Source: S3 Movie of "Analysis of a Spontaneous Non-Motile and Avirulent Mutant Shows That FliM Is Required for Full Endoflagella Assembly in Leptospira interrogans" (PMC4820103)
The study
The authors compare three strains of this spirochete, a bacterium with periplasmic flagella: isolate 702 from a dog, which carries a spontaneous one-nucleotide deletion in fliM (annotated as a flagellar motor switch protein); strain 733, used as wild type; and 702 compl, which is 702 carrying a replicative plasmid with an intact fliM under a constitutive promoter. They examine cell shape, movement, flagella and virulence.

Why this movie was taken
It is part of the motility assays, in which live mid-log cultures were viewed by dark-field microscopy. The file caption names no strain; from where the text cites it, this is 702 compl. There is one panel and no fluorescent marker: cells appear bright on a dark background. Scale bar 10 µm. The file has 230 frames; the frame interval is not stated for this movie. Assays were done with or without 1% methylcellulose, and which applies here is not stated.

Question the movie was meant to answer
What shape do the cells of this strain have, and do they move, and if so how?

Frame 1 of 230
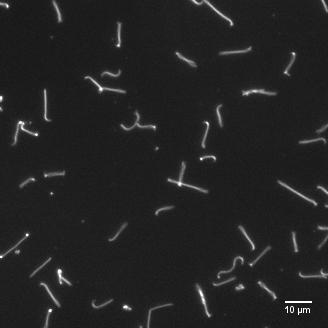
These Leptospira cells are thin, right-handed coiled cylinders whose motors lie inside the cell envelope. In wild-type leptospires, one periplasmic flagellum is anchored near each pole and runs a short way toward the middle. The coiled filament bends its end of the body into a hook, or into a wider spiral when the motor turns it the other way. A spiral leading end with a hooked trailing end drives swimming, whereas matching ends usually leave the cell rotating in place. FliM belongs to the motor's C-ring, which in other bacteria is needed for flagellar assembly, torque and switching. Strain 702 carries a fliM frameshift, so the plasmid copy tests whether intact FliM restores bent ends and propulsion.

Many cells here, mostly about 6–15 µm long, have a hook at one pole and a nearly straight shaft; a few form S or C shapes, and others look almost straight. The hooks suggest that many cells carry filaments stiff enough to bend the body, probably reflecting restored assembly, though apparently straight ends may be hooks seen edge-on or may lack working flagella. Several cells touch in V- or Y-shaped groups, either pairs stuck together or chance crossings. A single frame cannot show whether any motor is turning.

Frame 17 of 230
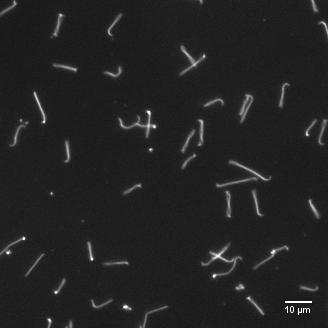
Many of these cells are swimming, so their motors are producing thrust as well as bending the ends. Two long cells travel along their own axes in opposite directions, one covering more than its body length, while others beside them swim crosswise, which rules out simple drift. In these swimmers the hook trails and the straighter-looking end leads, consistent with a spiral-front, hook-rear arrangement, although the spiral is not clearly resolved. The rear hook of one long cell alternates between a side-on hook and a bright point, as expected if the end is rotating; some apparently straight ends were therefore probably hooks seen edge-on.

One short swimmer slows and stops beneath a long cell, now with both ends looking bent, perhaps because one motor reversed and the ends now oppose each other. Several S- or C-shaped cells change shape without progressing, either for that reason or because they are stuck. Some V and Y groups have separated, so they were brief encounters, while one three-armed cluster persists.

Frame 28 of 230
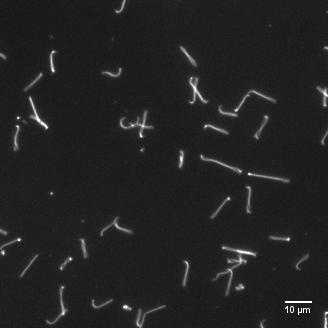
The swimmers keep their direction, so their motors hold one arrangement long enough for sustained runs. The two long cells slide past each other and separate, each advancing about 10 µm, less than a body length. At the end of its run the cell near the middle of the field barely advances and its leading end looks hooked, perhaps because the front motor is switching, although a rotating end seen side-on could look similar.

Non-progressing cells are of at least two kinds. The two short cells beneath the long swimmers turn or change end shape without leaving, as expected of turning motors without net thrust. The J-shaped cell in the upper part moves in steps instead: one end opens into a shallow S within a frame or two, holds that form for about five frames, then snaps back to a hook. That is not steady rotation, so its motor may be changing state, or a tethered end may be flipping. A C-shaped cell near the lower edge keeps one shape, so it is probably stuck or inactive.

One side-by-side pair opens into a wide V while still touching at one end; it may be daughters not yet separated, or cells with interlocked hooks. Another swimmer leaves its Y-shaped contact and crosses a new neighbour.

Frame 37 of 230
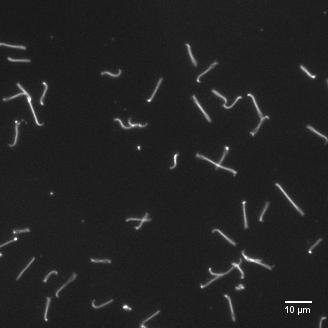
The motors keep driving sustained runs, but many of these runs curve rather than holding a straight course as I suggested earlier. The right-hand long cell advances about 10 µm while turning by roughly 40°. A shorter cell turns about 100° with its hook behind, then crosses the other long cell. Neighbours arc in both senses, so flow is not what steers them; asymmetric ends or nearby surfaces probably do. A weak flow is present all the same: a straight, unhooked cell near the lower left slides about 1 µm without changing shape, roughly a tenth of what the swimmers cover.

The other long cell has practically stopped, shifting about 2 µm, much of which this drift would explain, and both its ends bend at times. This fits opposed or mismatched motors better than a lost filament, although adhesion remains possible.

The side-by-side pair that opened into a V has now parted, and each cell touches a new partner. This favours a temporary hook contact, though daughters finally separating are not excluded. The X-shaped pair also splits, and one swimmer leaves the three-armed cluster while a remaining cell flexes from C to S. The lower C-shaped cell stays fixed.

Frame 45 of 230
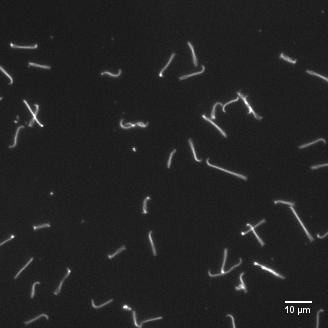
The cells can restart and probably reverse, which points to motors that change their working arrangement. The stalled long cell near the centre first forms a clear hook at its upper-left end, then moves away from it by about 4 µm with the straighter end leading. Earlier it swam roughly the opposite way, so its poles have apparently exchanged roles. Its pause therefore looks more like mismatched motors than lost filaments, although release from its crossing neighbour could also explain the restart. That neighbour swings around, slides back along it, touches hook to hook and parts.

The right-hand long cell continues about 9 µm, while swimmers on opposite sides of the field travel in opposing directions, so propulsion is still active. Two touching cells left of centre writhe without travelling, as expected if motors turn without net thrust. One Y-shaped pair folds side by side and stays together. The upper J-shaped cell now nearly holds its form, like the lower C-shaped one, so it may have stalled or stuck.

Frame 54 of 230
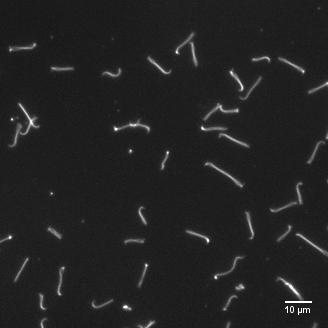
The swimmers' motors keep producing directed thrust, and several contacts that looked like attached pairs come apart. One cell of the crossed pair travels about 13 µm with its hook trailing. The cell leaving the T-shaped contact covers a similar distance, also hook-last, while turning through about 70°. Hook-rear propulsion therefore recurs in separate cells heading different ways. A shorter cell lies along the right-hand long swimmer, moves with it and then separates, so they were probably only sliding together.

The central long cell did not sustain the restart I described: it makes almost no headway, and now its opposite end hooks at times. Its apparent role exchange was brief or incomplete, which fits motors shifting between mismatched states, or adhesion. The long cell left behind at the T-contact goes from U to S shape without travelling, so turning ends need not give net thrust.

The upper J- and lower C-shaped cells stay exactly in place, although a loose speck has drifted about 10 µm since the first frame and the straight, unhooked cell about 7 µm the same way. The two fixed cells are therefore anchored, probably to the glass, while the drifting straight cell gives no sign of a working motor.

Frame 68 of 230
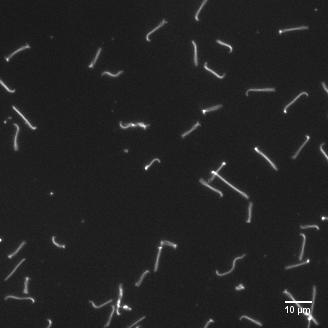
The cells keep converting motor rotation into thrust, and their curved paths and partings again argue against drift as the cause. The swimmer below the central long cell travels about 19 µm up past it, straighter end first and hook behind, bending its course by roughly 45°. A short cell follows a path of similar length but arcs the other way, turning about 90°, so steering differs between cells, perhaps through unequal ends or a nearby surface.

The central long cell rocks in place, then moves about 5 µm with the same end leading as in its earlier restart. A repeated run that way fits motors regaining an effective arrangement, although brief adhesion could also explain the pause.

The sliding pair above it parts, both cells hook-last. The last members of the left-hand cluster separate too, one swimming out, so that contact was reversible. The anchored upper J-shaped cell opens its hook into a shallow wave over two or three frames and keeps that form, again a step rather than steady turning. The lower S-shaped cell, by contrast, curls and opens its ends almost every frame while staying put, as expected if its motors turn within a held body. The lower C-shaped cell stays put.

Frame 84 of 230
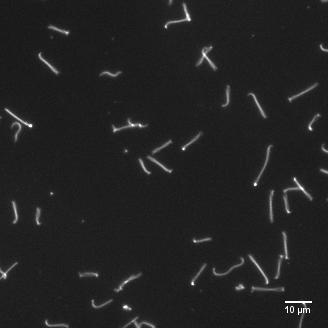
The central long cell's motors now hold a propulsive arrangement: it travels roughly 18 µm, its third run with the same end in front. Its trailing end alternates between a hook and a bright point, as expected of a rotating bent end, while its path swings through about 100° past several crossing cells. Its earlier stalling therefore looks reversible, which argues against lost filaments, though it does not separate motor mismatch from brief adhesion.

The two cells beside it cross, lie parallel for a moment, then leave in different directions, so this was another temporary contact. Near the top, two cells meet and remain crossed, perhaps snagged by their hooks, and another pair joins end to end in a V.

The lower S-shaped cell repeatedly curls and opens its ends without progressing, fitting turning motors whose thrusts cancel, or a tethered body. The lower C-shaped cell still neither flexes clearly nor travels.

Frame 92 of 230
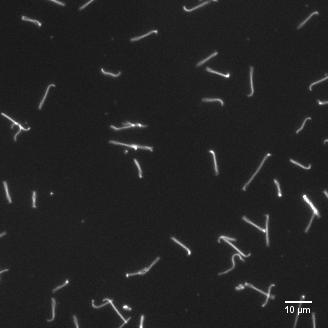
Some motors appear to switch and swap which pole leads, while most others hold a propulsive arrangement. The clearest case is a cell right of the upper crossed pair: hooked at its upper end, it pauses, bends at both ends, then swims about 9 µm upward with that end now straighter and the hook behind. A long cell below it similarly trades its lower hook for an upper one and creeps away. That is consistent with restored motor switching, though a rotating hook seen edge-on could mimic part of it.

Elsewhere, hook-last swimmers cover about 10–13 µm, two of them curving by roughly 75–115°. The crossed pair and end-to-end V near the top have come apart, so neither was firmly snagged. Two cells near the centre slide into one line; that extra length is overlap, not growth.

The upper J-shaped and lower S-shaped cells keep flexing without travel, while the lower C-shaped cell holds its form even as a swimmer touches it.

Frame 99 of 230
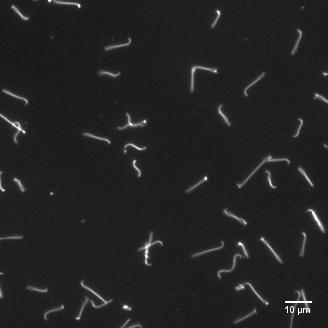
Hook-rear propulsion continues, but changes of leading end do not guarantee a run. The upright cell right of the upper pair, apparently the one that reversed, keeps its lower hook yet pivots roughly 40° with almost no advance. The long cell below it gains little ground while its two ends bend in turn or together. This weakens my reading of a clean pole exchange there; mismatched motors or adhesion would fit as well.

Elsewhere, one swimmer travels about 11 µm hook-last while curving roughly 70°, and another turns about 120°, so neighbours still steer independently.

The overlapped cells near the centre resolve into a swimmer that leaves hook-last and a partner that bends into an S without travelling. The T contact also separates. At the right, the bright side-by-side pair moves about 6 µm together, perhaps cells aligned or still joined after division.

A swimmer slides over the lower C-shaped cell without shifting it, supporting attachment.

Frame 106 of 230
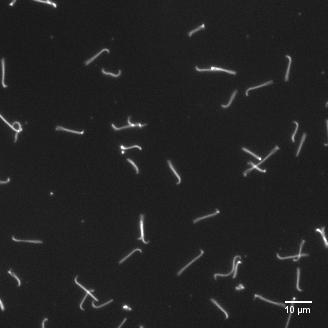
The motors keep driving hook-last swimming with independent steering. Near the centre, one cell travels about 9 µm, turning roughly 100° one way, while the cell below it covers about 10 µm and bends about 50° the other way. A third, below the upper pair, swings by over 100°, briefly bent at both ends, with its hook staying at the rear. Turning therefore needs no exchange of poles, and probably reflects unequal ends or a nearby surface.

Contacts remain loose. The right-angled upper pair folds shut, then one cell slides along the other until they lie almost in line; this overlap is not growth. One swimmer leaves the lower central cross, and another slides across an upright cell at the right without stopping.

The bright pair still moves together, but its upper end now forks, so it contains two bodies with separate ends, although a remaining division link is possible.

The lower S-shaped cell keeps changing shape without travelling, consistent with turning motors in an anchored body. The upper J-shaped cell re-forms its hook within about one frame and then holds it, so its end again moves in a step rather than turning steadily.

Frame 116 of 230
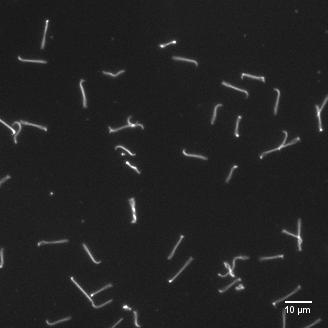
The clearest pole exchange so far shows that this strain's motors can change their working arrangement. A cell below the upper pair holds nearly still with its left end hooked, bends at both ends, then swims about 9 µm left with that end straighter and the opposite hook trailing. Its body does not turn around first, so a reversal, probably involving motor switching, explains this better than steering does.

Other cells change heading while keeping their poles. The short swimmer beside it swings through about 180° with its hook behind, and one of the upper pair parts and curves nearly as far in the same sense, while the central swimmer turns about 130° the other way.

Contacts remain temporary: the right-hand cross separates, but its long member then snags or crosses an S-shaped neighbour. A side-by-side pair near the centre advances together about 7 µm, perhaps aligned or still joined after division. The upper J-shaped cell flexes to a shallow V without travelling.

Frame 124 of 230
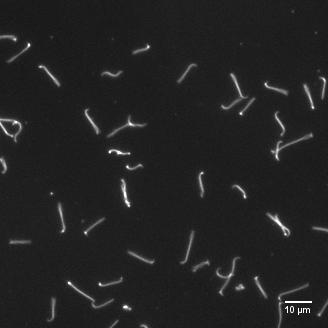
The motors hold opposed arrangements in some cells while others keep running, so the contrast between stalls and runs is sharp here. Near the centre, one swimmer travels about 11 µm and curves roughly 75° with its hook always behind. The shorter cell below it starts the same way but slows to a near halt as both ends become bent, which fits a front motor changing state, though adhesion is possible. Near the top, apparently the cell that had reversed now rocks with both ends bending at times and gains little ground, so reversal need not lead to a lasting run.

On the left, two neighbours curve about 90° in opposite senses, both hook-last, again arguing against flow.

The long right-hand cell slides about 5 µm along its S-shaped neighbour, so it was not firmly snagged. The lower-right Y pair folds parallel, then forks again. The bright central pair advances another 6 µm together; the upper J- and lower C-shaped cells stay put.

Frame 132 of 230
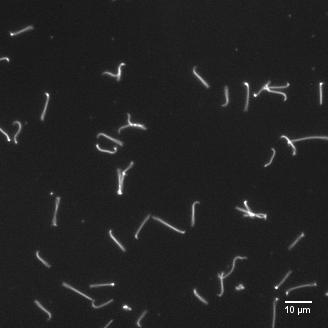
A change in motor arrangement stalls one cell in the upper right, and perhaps begins a reversal, while its neighbours keep running. It slows to a creep with its left end hooked behind, bends at both ends, then keeps its right end hooked and inches back by only a micrometre or two. It does not turn around, so one or both motors may have switched. The backward step is little more than the weak drift would give, however, and swimmers arriving against the cell could also have pushed it.

Below centre, two swimmers travel about 11 µm, curving roughly 80° and 100° in opposite senses until their leading ends nearly meet, both hook-last. Steering therefore still needs no pole exchange.

Contacts form and dissolve through swimming: the S-shaped neighbour leaves the long right-hand cell just as a hook-last swimmer crosses that cell's rear. The bright central pair opens into crossing bodies, then a V touching at its lower end, so two cells are clear, though a division link is possible. A swimmer reaches the upper J-shaped cell, which, like the lower C-shaped one, stays put.

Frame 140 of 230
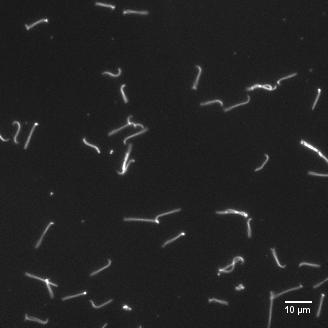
Most swimmers keep their motors in a propulsive arrangement, and contact with another cell rarely stops them. Below centre, the two cells that met nose to nose cross into an X and slide past each other. Each advances about 11 µm, until their trailing hooks touch. The swimmer that reached the upper J-shaped cell also carries on, about 8 µm downward with its hook behind, while the J-shaped cell only changes its curve.

Between the long right-hand cell and the central swimmers, the small S-shaped cell creeps about 3–4 µm, often bent at both ends, while a hook-last neighbour below centre covers about 13 µm. That contrast fits similar ends giving poor thrust, although drag from the surface is possible.

Three crossed groups partly fold into side-by-side lines. Two have a beaded brightness, probably from overlapping coiled bodies rather than fusion; a third member slides out of two of them. The bright V pair moves about 6 µm, still in contact, and the lower C-shaped cell stays put.

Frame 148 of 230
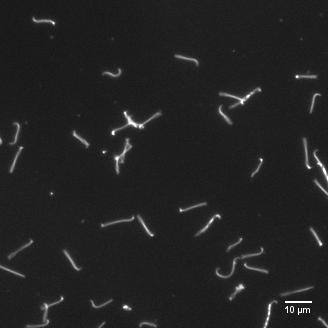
Most motors keep running in a propulsive arrangement, but one cell near the top shows how strongly both ends can bend at once. The cell curls almost into a ring, then opens and creeps left, straighter end first and hook behind. Both motors were probably bending their ends the same way before one changed state, though a rotating body seen end-on could exaggerate the curl.

The two cells that crossed below centre now part, gaining about 8–10 µm in opposite directions. The swimmer beneath them turns about 90° one way, while a cell below the upper pair swings about 120° the other, each with its hook at the rear. At the right, another covers about 12 µm, curving alongside a bright pair.

The lower S-shaped cell keeps its place as its partner swims out hook-last, so their looped overlap was reversible. A beaded pair below centre advances about 10 µm as one unit. The upper-left cell, bent at both ends, pivots with little progress, consistent with mismatched motors; the upper J- and lower C-shaped cells stay put.

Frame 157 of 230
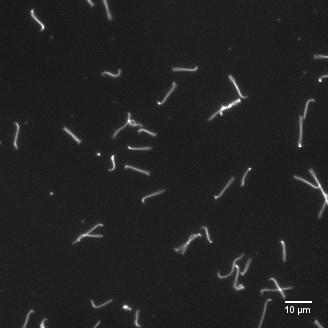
The motors sustain long hook-last runs in most cells, while one run ends as the leading end changes form. At lower right, a straight-looking swimmer travels about 7 µm, then halts with its front end hooked. It stops just as it meets the upright cell below, so either a front-motor change or that contact could be responsible; another swimmer then crosses it.

Above it, a short cell covers about 16 µm, turning roughly 150° with its hook behind. A neighbour near the bright pair curves about 100° the other way, so steering is still cell-specific.

The clustered cells left of centre come apart: one swims out about 11 µm, and two others leave a short S-shaped companion that goes nowhere, consistent with mismatched ends or adhesion. The bright pair advances about 9 µm and forks at its lower end, again showing two bodies. The upper-left cell only pivots, bent at both ends; the upper J- and lower C-shaped cells stay put.

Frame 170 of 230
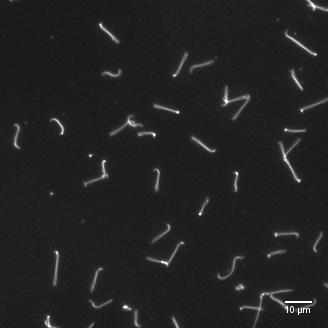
Motors appear to swap working arrangements in some cells while most keep running. Beside the bright pair, one cell stays hooked at its lower end, bends at both ends, then swims about 8 µm downward with that end straighter and the other hook trailing. That fits a motor-driven reversal, although contact with the pair may have helped; it then stalls touching them. Left of the central cluster, another cell creeps about 5 µm and stops as both ends bend, which suggests opposed motors or adhesion.

Right of centre, a swimmer covers about 18 µm, turning roughly 100° with its hook behind, while the short S-shaped cell beside it gains only a few micrometres.

A third cell leaves the bright group hook-last, so the fork I noted earlier was probably partly this cell. The two remaining bodies open into a V but still touch at one end, leaving a division link possible. The left-hand Y parts into two hook-last swimmers; the upper J- and lower C-shaped cells stay put.

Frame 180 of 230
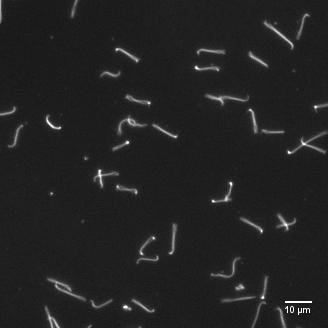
The motors still drive long runs, but the visible bent end is not always at the rear. Near the right side, a short horizontal cell travels about 8 µm toward its own bent end, and another above it covers about 16 µm with its front looking bent at times. Their leading ends may be spirals resembling hooks, so I relied too heavily on hook-last swimming when identifying reversals.

Near the top, one of two neighbours runs about 12 µm, curving roughly 60° with its hook behind. The other gains only about 2 µm, bent at both ends at times, as mismatched motors or adhesion would predict.

In the zigzag trio, the bridging cell swims out hook-last, advancing about 10 µm and turning roughly 90°, while its former partners meet each other. The bright group pivots without separating; its three arms could mean three cells or one long cell crossing another. The upper J- and lower C-shaped cells stay put.

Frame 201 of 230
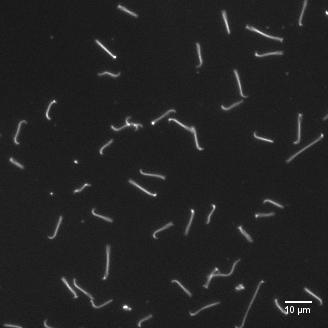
Motors give both sustained thrust and a fresh reversal in this interval. Near the centre, one cell swims roughly 30 µm and turns about 180° with its hook always behind, then meets another swimmer nose to nose.

The clearest change is beside the persistent knot left of centre. One cell swims into it hook-last, then backs out about 9 µm without turning around, its other end now leading and a bright, probably hooked, end behind. Motor switching fits this well, although contact with the knot may have triggered it.

At the left, a C-shaped cell straightens one end, creeps about 4–5 µm, then curls into a C again. This is consistent with matching ends giving poor thrust until one changes state.

The three-armed cross at the right edge separates, leaving one long cell, so that was a crossing rather than a division link. The upper J-, lower S- and lower C-shaped cells stay put.

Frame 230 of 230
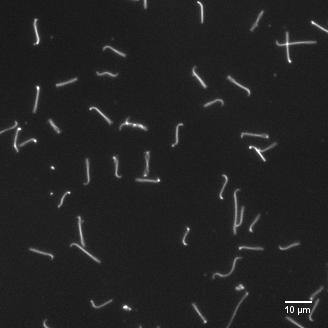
The motors of one free cell exchange roles, giving the clearest reversal away from any neighbour. The nose-to-nose pair near the centre slides past and parts. The upper member climbs with a bright, bent end behind, slows as both ends bend, then backs down about 12 µm without turning around. No contact could push it, so motor switching is the likely cause. The other apparently keeps its hook behind through an arc of about 180°.

The cell that backed out of the knot reverses again and re-enters, hinting at repeated switching. The knot curls into loops and persists, while the lower S-shaped cell loses its partner. It still flexes in place; the upper J- and lower C-shaped cells also stay put. A loose speck has drifted almost 40 µm over the movie without these cells following, so they are anchored rather than merely failing to swim.

The movie therefore ends with mostly hook-ended cells that run, curve and sometimes reverse, alongside a few anchored ones. This fits working flagella with intact FliM, but crediting the plasmid requires comparison with 702 and 733.

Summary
Leptospires swim by turning periplasmic flagella anchored near each pole. Each flagellum bends its end of the body, and in wild type a spiral front with a hooked rear gives thrust, while matching ends largely cancel [PMC8837006].

These cells are mostly 6–13 µm long, hooked at one or both ends from frame 1. By frame 17 many swim in different directions, usually hook-last. Through frames 28–230 runs continue, typically near 1 µm per frame, and many curve by 40–180° in either sense, with neighbours steering independently. Some cells stall with both ends bent, then restart (the central long cell, frames 37–84). A few back up without turning around (frames 84–92, 106–116 and 170–230), probably through motor switching. Contacts usually form and dissolve as cells slide past each other. A weak drift of about 0.15 µm per frame carries a loose speck and a straight, unhooked cell leftward, but not an upper J-, a lower S- and a lower C-shaped cell, which are therefore anchored. The S-shaped cell flexes almost every frame, the J-shaped one changes in occasional steps, and the C-shaped one barely changes. The frame interval is unstated, so speeds per second cannot be given.

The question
The cells are thin rods, typically with a hook at one or both ends; some are S-, C- or J-shaped, and many apparently straight ends may be hooks seen edge-on (frames 1, 54, 106, 148, 230). Most move by active translation, often along arcs (frames 17, 68, 84, 201). Where a moving, isolated cell had one end clearly more bent, that end trailed in about 94% of measurements. Some pivot or flex without progress, and a few apparently reverse (frames 92, 116, 230).

The movie answers the question clearly for hooked shape and translation, but only partly for mechanism: leading spirals and direction of rotation are not resolved, and some reversals are ambiguous. Of the paper's two companion movies, one shows mostly straight cells and long chains that shift together with little movement of their own, the other hooked cells swimming hook-last like these. If they are 702 and 733, they support restoration by the plasmid's FliM, but their captions name no strain or medium.

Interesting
1. Curved runs go both ways. Among 52 tracked uninterrupted runs, 23 turned clockwise, 21 anticlockwise and 8 hardly turned, so neither the weak drift nor one shared handedness explains them. Unequal ends or a nearby surface could. The curving is certain, its cause is not. Test: track cells in deep and shallow chambers with and without methylcellulose, while recording end shapes.

2. Certain places hold cells. The knot left of centre stays at one spot through the whole movie, with a short upright arm and a longer body that flex but do not part in the sampled frames, while passing swimmers join and leave. The lower S-shaped cell also gains and loses partners. Anchored cells may snag swimmers, an early step toward aggregation. Sure of the pattern, moderately sure that the same cells remain. Test: label a few cells, or vary the surface coating.

3. Anchored cells differ in their motion. The S-shaped cell reshapes almost every frame, the J-shaped cell flips an end and then holds it, and the C-shaped cell hardly changes. Anchoring alone would not explain that difference, so their motors may be running, stepping or stopped. A guess. Test: compare cells treated with a protonophore, and examine immobile cells by cryo-electron tomography.

